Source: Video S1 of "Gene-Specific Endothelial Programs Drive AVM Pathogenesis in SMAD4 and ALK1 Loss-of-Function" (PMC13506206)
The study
The authors knock down SMAD4 or ALK1, two BMP pathway genes mutated in hereditary hemorrhagic telangiectasia, in human umbilical vein endothelial cells (HUVECs), expose the monolayers to laminar flow, and compare how the cells respond.

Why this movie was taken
It belongs to the live migration experiments on single-population monolayers. The cells are most likely treated with control siRNA (siCTRL); siSMAD4 or siALK1 is possible. Nuclei are labelled with the live dye SPY505 (shown in cyan) so that each cell can be tracked; cell borders are not labelled. Flow gives a low shear stress of 0.6 Pa; its direction is not marked in the frames seen. Each frame is a 3×3 tiled confocal field with 3 z-slices, taken every 7.5 min for 48 h. The clock in the first frame reads 00:00 hours. No scale bar is visible.

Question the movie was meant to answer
How do the cells in the monolayer move over time under low shear stress, in which direction and how fast?

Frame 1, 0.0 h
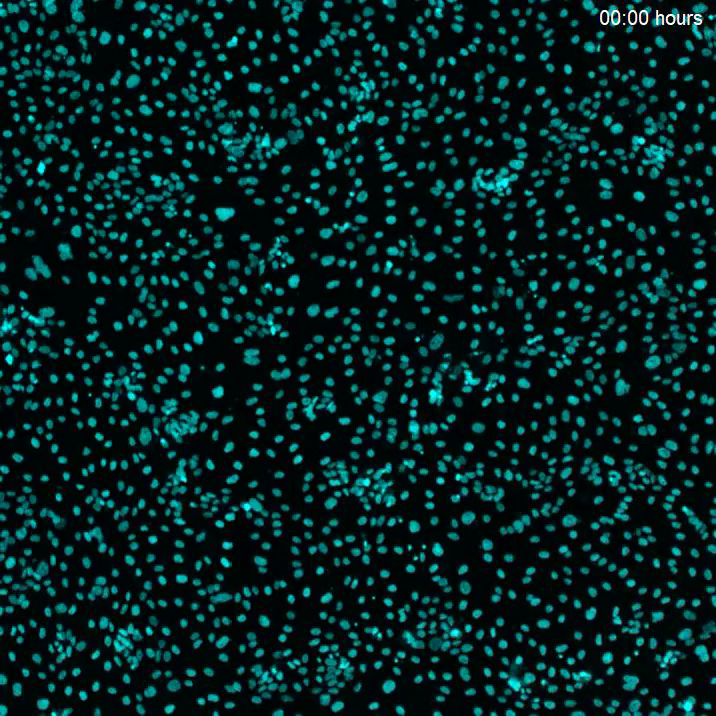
These HUVECs form an endothelial monolayer, the sheet that lines a vessel and meets flowing blood. SPY505 marks the DNA of each cell, so the nuclei stand in for cell positions, while the junctions and cell bodies between them stay unseen. In other work, endothelial cells sense shear through junctional complexes (PECAM-1, VE-cadherin, VEGFR2) and other mechanosensors, then remodel actin, polarise and migrate, often against the flow. BMP9/10 signalling through ALK1 and SMAD4 tunes this response, and losing it in hereditary hemorrhagic telangiectasia probably contributes to arteriovenous malformations. The experiment asks how far, how fast and in which direction cells move at 0.6 Pa; this population is most likely the control.

At the start, the sheet looks populated throughout but uneven. Most oval nuclei are spaced about a cell width apart, as expected for spread, confluent cells, yet dozens of crowded knots hold touching or overlapping nuclei, probably left from seeding. The wider dark spaces could be large, spread cells or true gaps. A few oversized or closely paired nuclei suggest polyploid or binucleate cells, and small bright specks may be dying-cell fragments. The nuclei's long axes point many ways, so the sheet shows no obvious shared alignment yet; migration cannot be judged from one frame.

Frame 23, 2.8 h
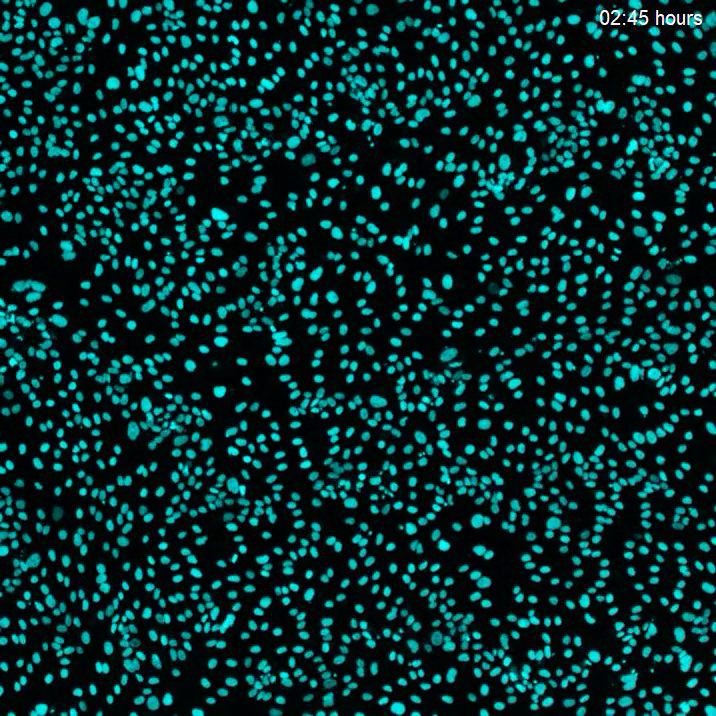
The endothelial cells are rearranging within the sheet, but they have not yet adopted one common heading. Many crowded knots loosen progressively over these 2.75 h, and their nuclei separate into neighbouring space, which fits the idea that the knots were uneven seeding. Nuclei also move into the wide sparse patch near one edge, while other sparse patches open elsewhere, so cells are being redistributed.

Motion differs between neighbours: one closely paired set of nuclei drifts steadily by about two nuclear lengths, while a large nucleus nearby hardly moves. Probably the cells are remodelling junctions and matrix adhesions to slide past one another, driven by crowding, early shear sensing or both; without a no-flow comparison, these cannot be separated. Nuclear long axes remain mixed, giving no clear sign of flow alignment.

SPY505 brightens across nearly all nuclei, most likely from continued dye uptake rather than a synchronous rise in DNA.

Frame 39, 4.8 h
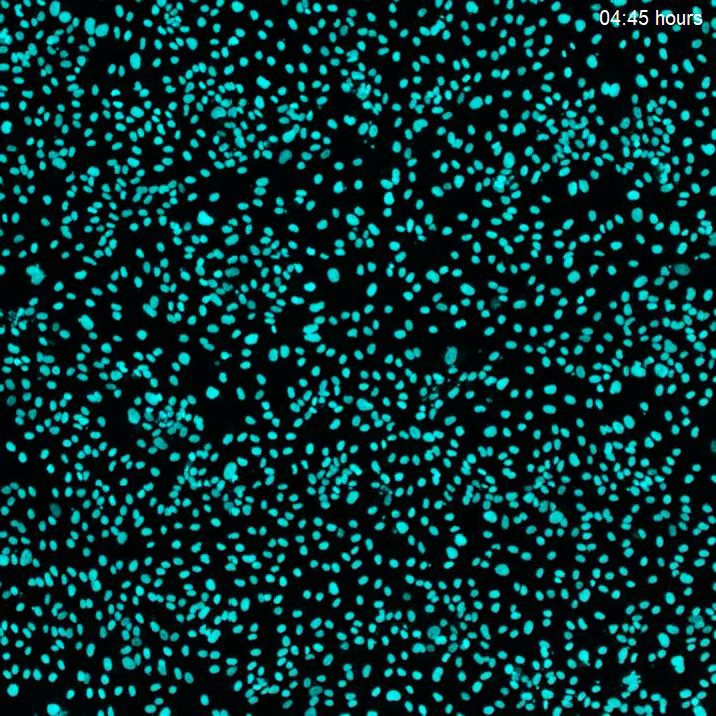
The endothelial cells keep migrating within the sheet, still without a shared heading. One irregular, possibly multinucleated cell beside a sparse patch advances steadily into it, covering about three to four ordinary nuclear lengths in 2 h. A nearby cell covers almost three lengths in nearly the opposite direction, while some large nuclei elsewhere barely shift. Cells passing each other this way need local traction and junction turnover, so bulk drift cannot explain the motion. The open space probably draws cells in by easing crowding and letting them extend protrusions, but membranes are unlabelled. Any flow-directed polarity is either not yet established or too weak to override these local cues; nuclear axes also remain mixed.

The earlier seeding explanation for the knots now looks incomplete: some disperse, but others persist, and a cluster of small nuclei beside a large one tightens. Cell–cell adhesion or overlapping cells may hold such groups together; nuclei alone cannot distinguish these.

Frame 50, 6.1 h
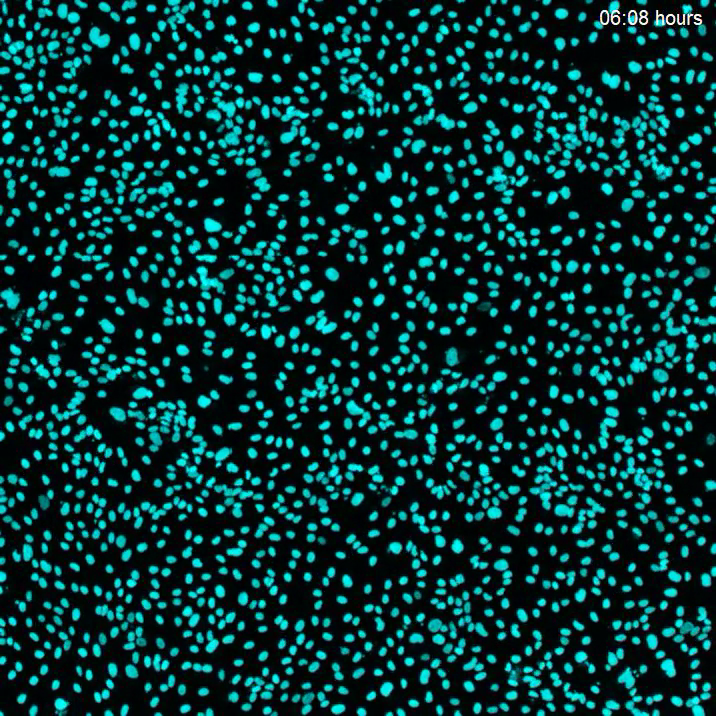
The endothelial cells are still exchanging places within the sheet, but a shared lean now lies beneath the mixing: about 69% of tracked nuclei shift leftward, by 0.3 of a nuclear length on average over 1.4 h. Their individual headings scatter widely, so local cues still outweigh any common guidance. If an ordinary nucleus is 12–15 µm long, half the cells cover at least 8–9 µm in an hour. The lean differs between regions, being weakest at the upper left, which argues against movement of the stage. It could be an early response to 0.6 Pa or a release of uneven packing.

An irregular, possibly multinucleated cell travels toward the near edge of the field by about three nuclear lengths, while a large-nucleus cell nearby moves about two lengths nearly the opposite way and another hardly shifts. Adhesion, polarity and neighbour pull probably set these differences.

The knot that was tightening beside a large nucleus now loosens, its small nuclei spreading apart, so that compaction was transient. Nuclear axes remain mixed.

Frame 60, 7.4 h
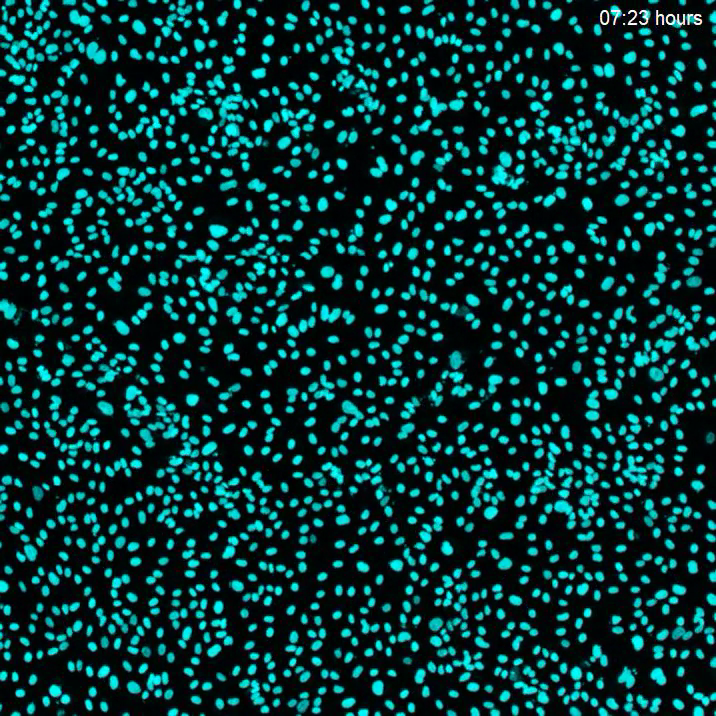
The endothelial cells keep reshuffling, with the leftward lean still present: about two-thirds of tracked nuclei shift left, by a quarter of a nuclear length on average in 1.25 h, while the rest head elsewhere. Polarity is therefore biased, not shared. The large-nucleus cell beside the loosening knot moves steadily outward by about one and a half ordinary nuclear lengths, while another, across a sparse patch, covers a similar distance in nearly the opposite direction. If an ordinary HUVEC nucleus is 12–15 µm long, both travel at roughly 15–20 µm per hour, among the fastest tenth; the typical cell covers about 9 µm per hour.

The knot's small, stacked nuclei lose their tidy row and become more loosely arranged, extending the relaxation seen earlier. Yet a third large-nucleus cell moves toward this group, so easing of crowding cannot be the only guide. Each cell probably follows its own polarity and the pull of its neighbours, exchanging junctions as it slides. Nuclear axes remain mixed, so 0.6 Pa has produced no obvious alignment.

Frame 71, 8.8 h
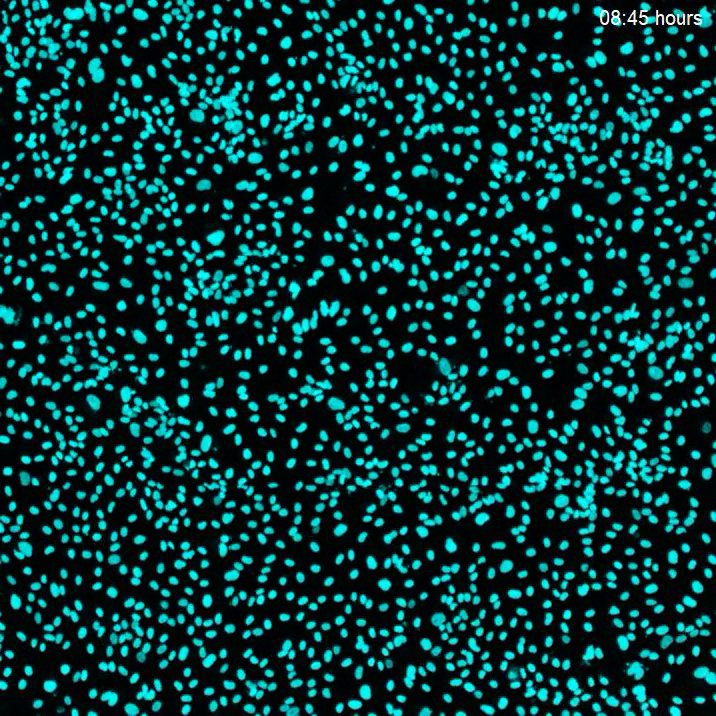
The endothelial cells are still trading places under mainly local guidance, while about 64% of tracked nuclei keep drifting leftward. Two cells with large nuclei approach each other from opposite sides, each moving about two ordinary nuclear lengths in 1.4 h and closing more than half the distance between them, roughly 20 µm per hour on the earlier size assumption. The typical cell covers about 9 µm per hour, much as in the previous interval and somewhat more than the 7 µm per hour of the first hours, so the sheet is in its most motile phase so far. A cell with a large, heart-shaped nucleus nearby hardly shifts, so neighbours with similarly large nuclei still differ in motility.

Several neighbouring cells draw into an oblique file, their nuclei side by side and partly crosswise to it. Junctional coupling or compression between neighbours could produce this, and one local file is no evidence of flow alignment. A crowded knot above them stays compact, so packing relaxes in some places and persists or builds in others. Nuclear axes across the sheet remain mixed.

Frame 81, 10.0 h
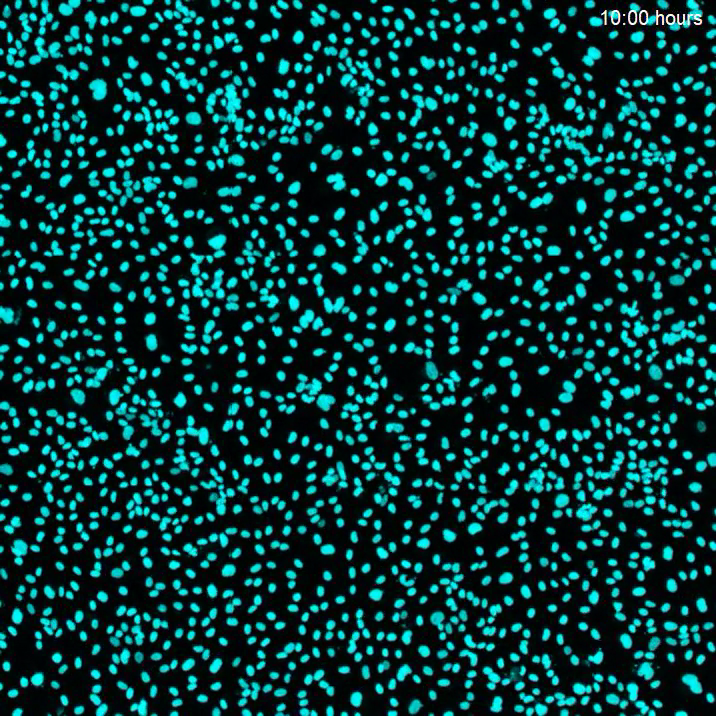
The endothelial cells are still migrating on mixed headings, and nuclei that keep company can now be seen travelling as a unit. A tight cluster of about three nuclei moves steadily into the sparse patch beside it, covering two to three ordinary nuclear lengths in 1.25 h without scattering. This could be a few strongly coupled cells or one multinucleated cell; without borders, the two look alike. The oblique file of nuclei mostly persists as two compact groups, again suggesting lasting cohesion.

The two converging large-nucleus cells apparently stop closing in and slide past each other, ending one behind the other in a wide nucleus-free zone. Their spread bodies probably fill that zone, exchanging junctions as they pass.

The leftward lean is weakening: about 59% of tracked nuclei still shift that way, against 64–69% over the preceding four hours, and the typical cell eases from about 9 to 8 µm per hour. Several large, paler nuclei still move left. Whatever cue favoured the left is probably fading or being overridden by local packing; the flow direction is unknown. Nuclear axes remain mixed.

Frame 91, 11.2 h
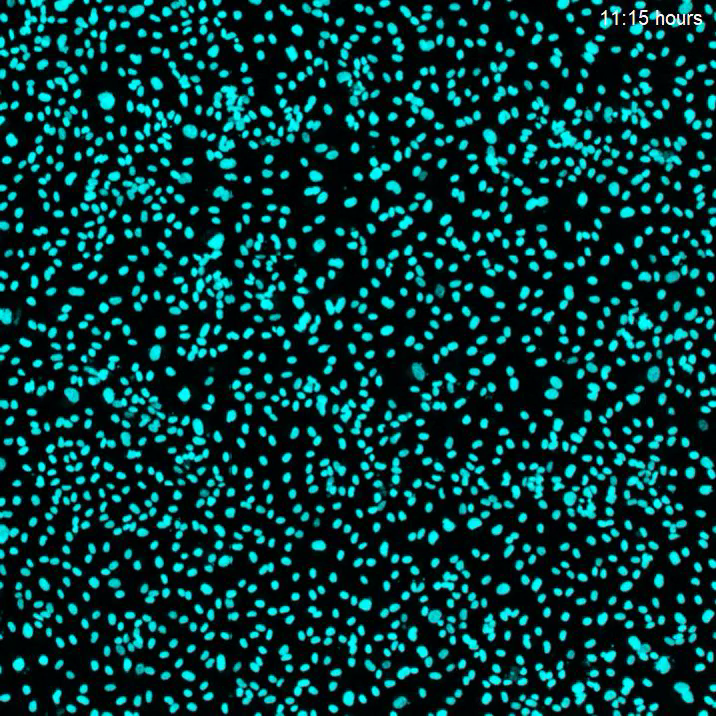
The endothelial cells are still changing neighbours, and the sheet as a whole now shows no left–right preference: tracked nuclei divide almost evenly, so the earlier leftward lean has gone. Some large-nucleus cells still hold it. Three with large, pale nuclei near mid-sheet, plus two large nuclei travelling side by side, continue leftward by roughly one to one and a half ordinary nuclear lengths in 1.25 h, or about 10–16 µm per hour on the earlier size assumption. A brighter-nucleus cell beside one of them moves the opposite way, a closely paired V of nuclei stays put, and a large-nucleus cell elsewhere heads toward the opposite side. Some cells therefore keep an established polarity after the population has lost its bias. The typical cell covers about 7 µm per hour.

A narrow gap beside a short file of nuclei fills as that file breaks up, so neighbours are probably exchanging junctions and spreading into less crowded space. A crowded knot nearby loosens while others persist. Nuclear axes remain mixed.

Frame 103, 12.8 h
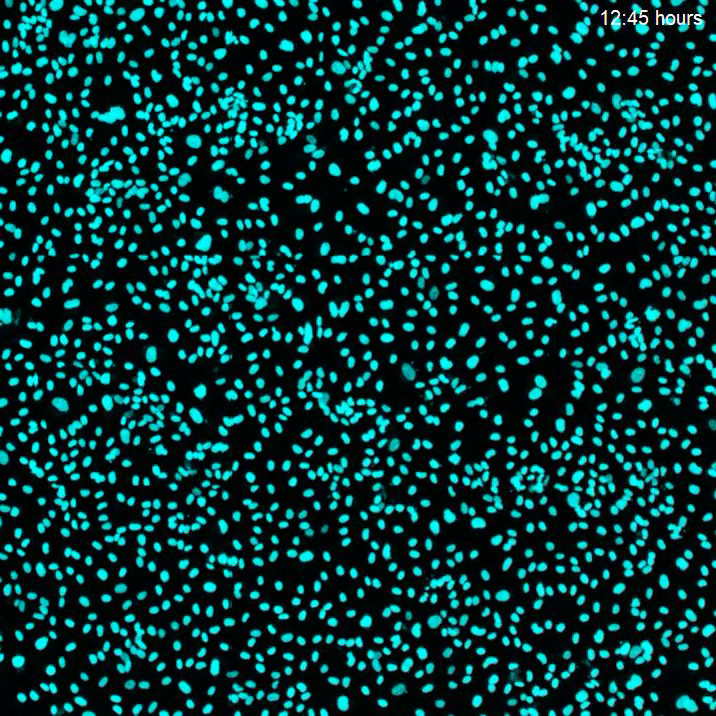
The endothelial cells are tipping toward the opposite side from before: about 61% of tracked nuclei now shift rightward, reversing the lean of the first ten hours. Several cells resist, so each probably holds its own front–rear polarity for hours. The cells with large, pale nuclei and the two large nuclei travelling side by side continue leftward by about one to one and a half ordinary nuclear lengths in 1.5 h, or 8–15 µm per hour on the earlier size assumption. The brighter-nucleus cell beside one of them continues the other way, with the majority, and the V-shaped pair barely shifts.

Crowded cells keep changing their packing. Near one edge, a loose group draws into a short file of side-by-side nuclei, then starts to loosen; elsewhere a compact knot opens into a ring, while a mid-sheet group tightens. Transient compression and junction exchange probably drive this.

Nuclear axes are still mixed, with a first slight excess lying crosswise to the left–right movement, about 40% within 30° of that axis against 33% by chance. The reversal cannot yet be assigned to flow.

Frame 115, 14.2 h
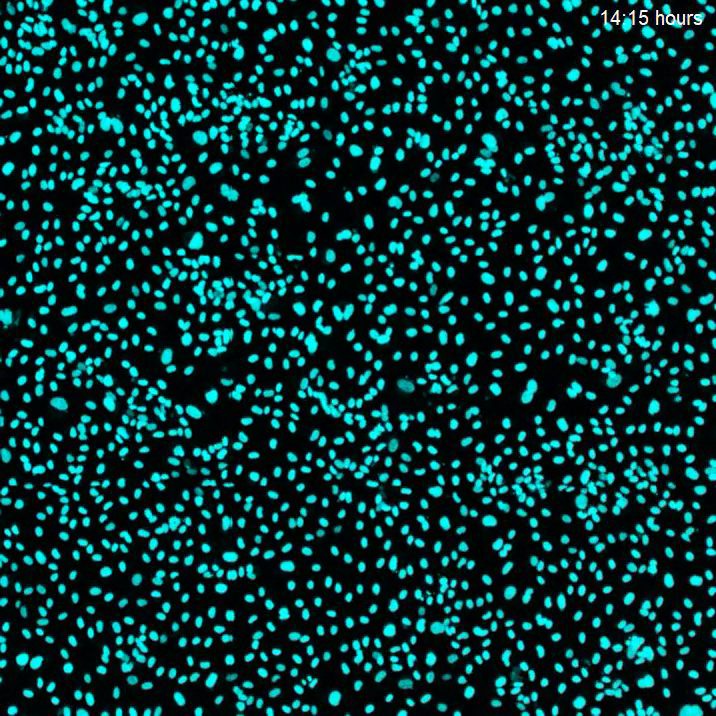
A rightward bias is spreading through the endothelial sheet: about 72% of tracked nuclei now shift that way, by 0.3 of a nuclear length on average in 1.5 h. Individual polarity still produces strong dissenters. The two large nuclei travelling side by side advance leftward by about one ordinary nuclear length, and a large, pale nucleus beyond them goes the same way by slightly more than two, roughly 20 µm per hour on the earlier size assumption. Another pale nucleus mid-sheet moves crosswise, and the V-shaped pair barely shifts.

A crowded file in the upper part of the sheet loosens into separate nuclei, while a sparse patch widens elsewhere, so cells are probably exchanging junctions as local tension shifts.

One pale, textured nucleus comes to lie beside a brighter, slender one by about 13.6 h, then disappears beneath it. Two parallel bars result briefly, but they are two separate nuclei meeting, not dividing chromosomes; these cells can evidently overlap as they pass.

Nuclear axes begin to favour the direction crosswise to the drift, about 44% lying within 30° of it against 33% by chance.

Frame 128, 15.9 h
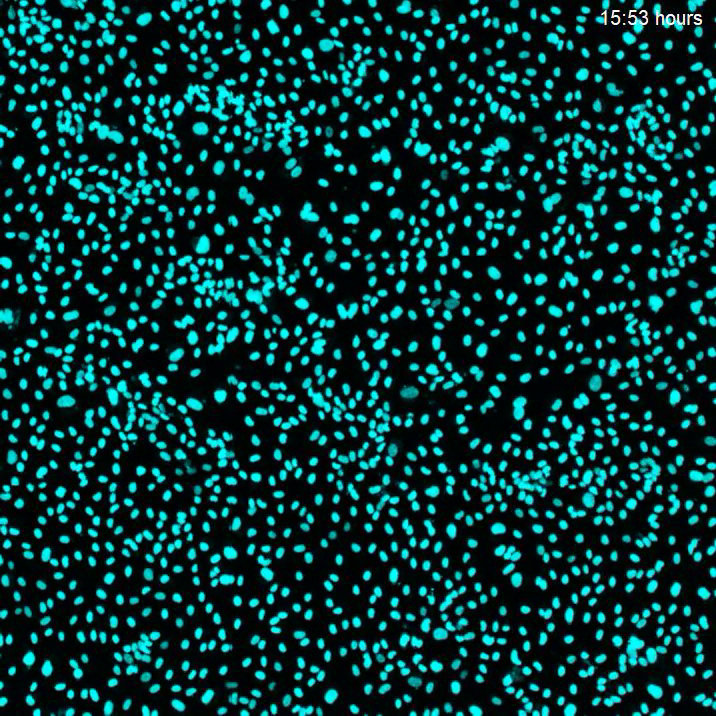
The endothelial cells are increasingly sharing one heading: nearly 80% of tracked nuclei now shift rightward, by about a third of a nuclear length in 1.6 h. Their typical pace has meanwhile dropped to about 6 µm per hour, so coordination rises as motility falls. Dissenters remain. The large pale-nucleus cell beyond the travelling pair continues leftward by nearly two ordinary nuclear lengths, roughly 15 µm per hour on the earlier size assumption, and the pair now travels largely crosswise. The V-shaped pair hardly shifts.

At mid-sheet, the slender bright nucleus and the pale one hidden beneath it separate: a large, pale oval emerges at about 15.0–15.9 h beside a smaller pale nucleus while the bright one moves off. One cell has passed under or over another, and neither nucleus swells.

Crowding still shifts locally: an upper group draws into a denser band as the neighbouring sparse zone widens, and a knot near the lower edge tightens. Nuclear axes now clearly favour the direction crosswise to the drift, about half lying within 30° of it. Either shear or collective compression could orient them; flow direction is unknown.

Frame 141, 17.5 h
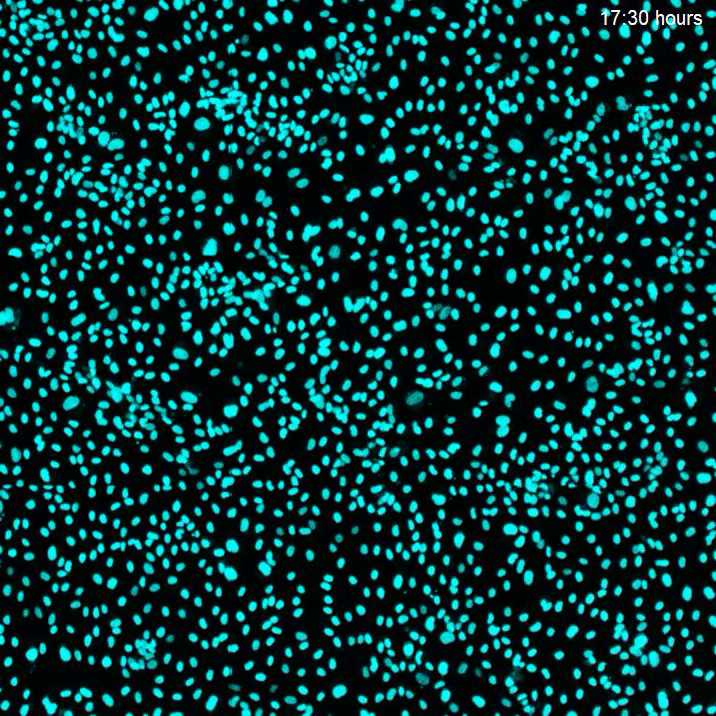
The rightward bias now involves most of the endothelial sheet: about 85% of tracked nuclei, large and small alike, shift that way by 0.4 of a nuclear length on average in 1.6 h. Two large-nucleus cells right of mid-sheet and a closely paired set left of it cover about one and a half to two ordinary nuclear lengths, roughly 11–19 µm per hour on the earlier size assumption, well above the typical 5–6. Another large, irregular nucleus near mid-sheet travels steadily crosswise to them, and a stacked pair across the lower sparse zone moves obliquely the opposite way. Small specks that stay put while nuclei pass show that the sheet is moving, not the stage. Shear still cannot be credited without the flow direction.

The V-shaped pair, long nearly still, now shifts by up to one length, joining the majority. The pale mid-sheet nucleus turns and tilts beside its smaller partner. An upper knot tightens while a lower band partly disperses.

About half of nuclear axes lie within 30° of the direction crosswise to the drift, against a third by chance.

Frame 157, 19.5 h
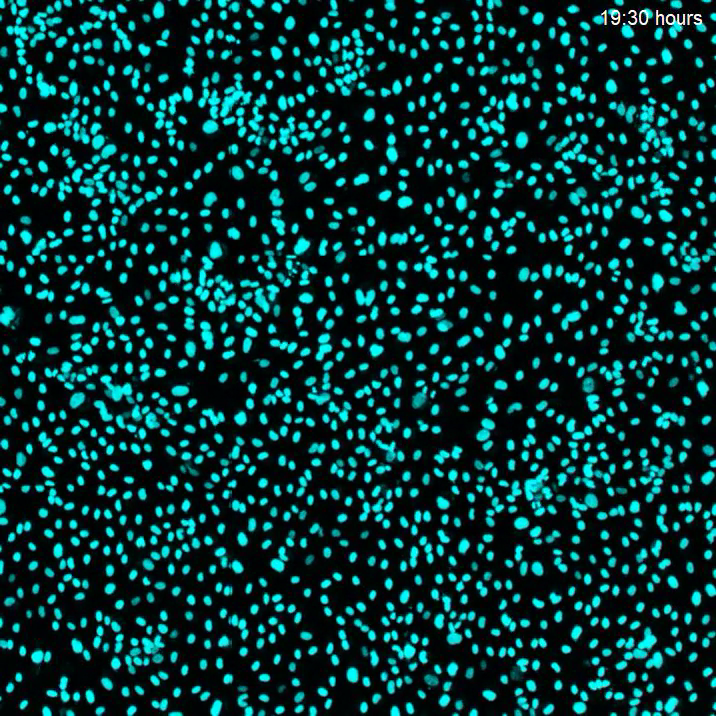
The endothelial cells now share a strong rightward bias: about 85% of tracked nuclei shift that way, by nearly half a nuclear length on average in 2 h. Cells of all nuclear sizes take part, while their typical pace falls to about 5 µm per hour on the earlier size assumption. The V-shaped pair joins them while its arms separate. The stacked pair across the lower sparse zone continues the opposite way by about two lengths, and some knots barely shift. Without the flow direction, shear still cannot be credited.

Left of mid-sheet, two large-nucleus cells move apart and the sparse patch between them widens; their stretched bodies probably cover it, though a true gap is possible.

Beside a crowded knot, small bright specks appear by about 18.8 h and scatter, probably nuclear fragmentation in a dying cell.

The pale mid-sheet nucleus slides partly beneath a bright neighbour at about 18.5–19.5 h, so its outline changes by overlap. More than half of nuclear axes now lie within 30° of the direction crosswise to the drift, against a third by chance, so the sheet has acquired a modest alignment.

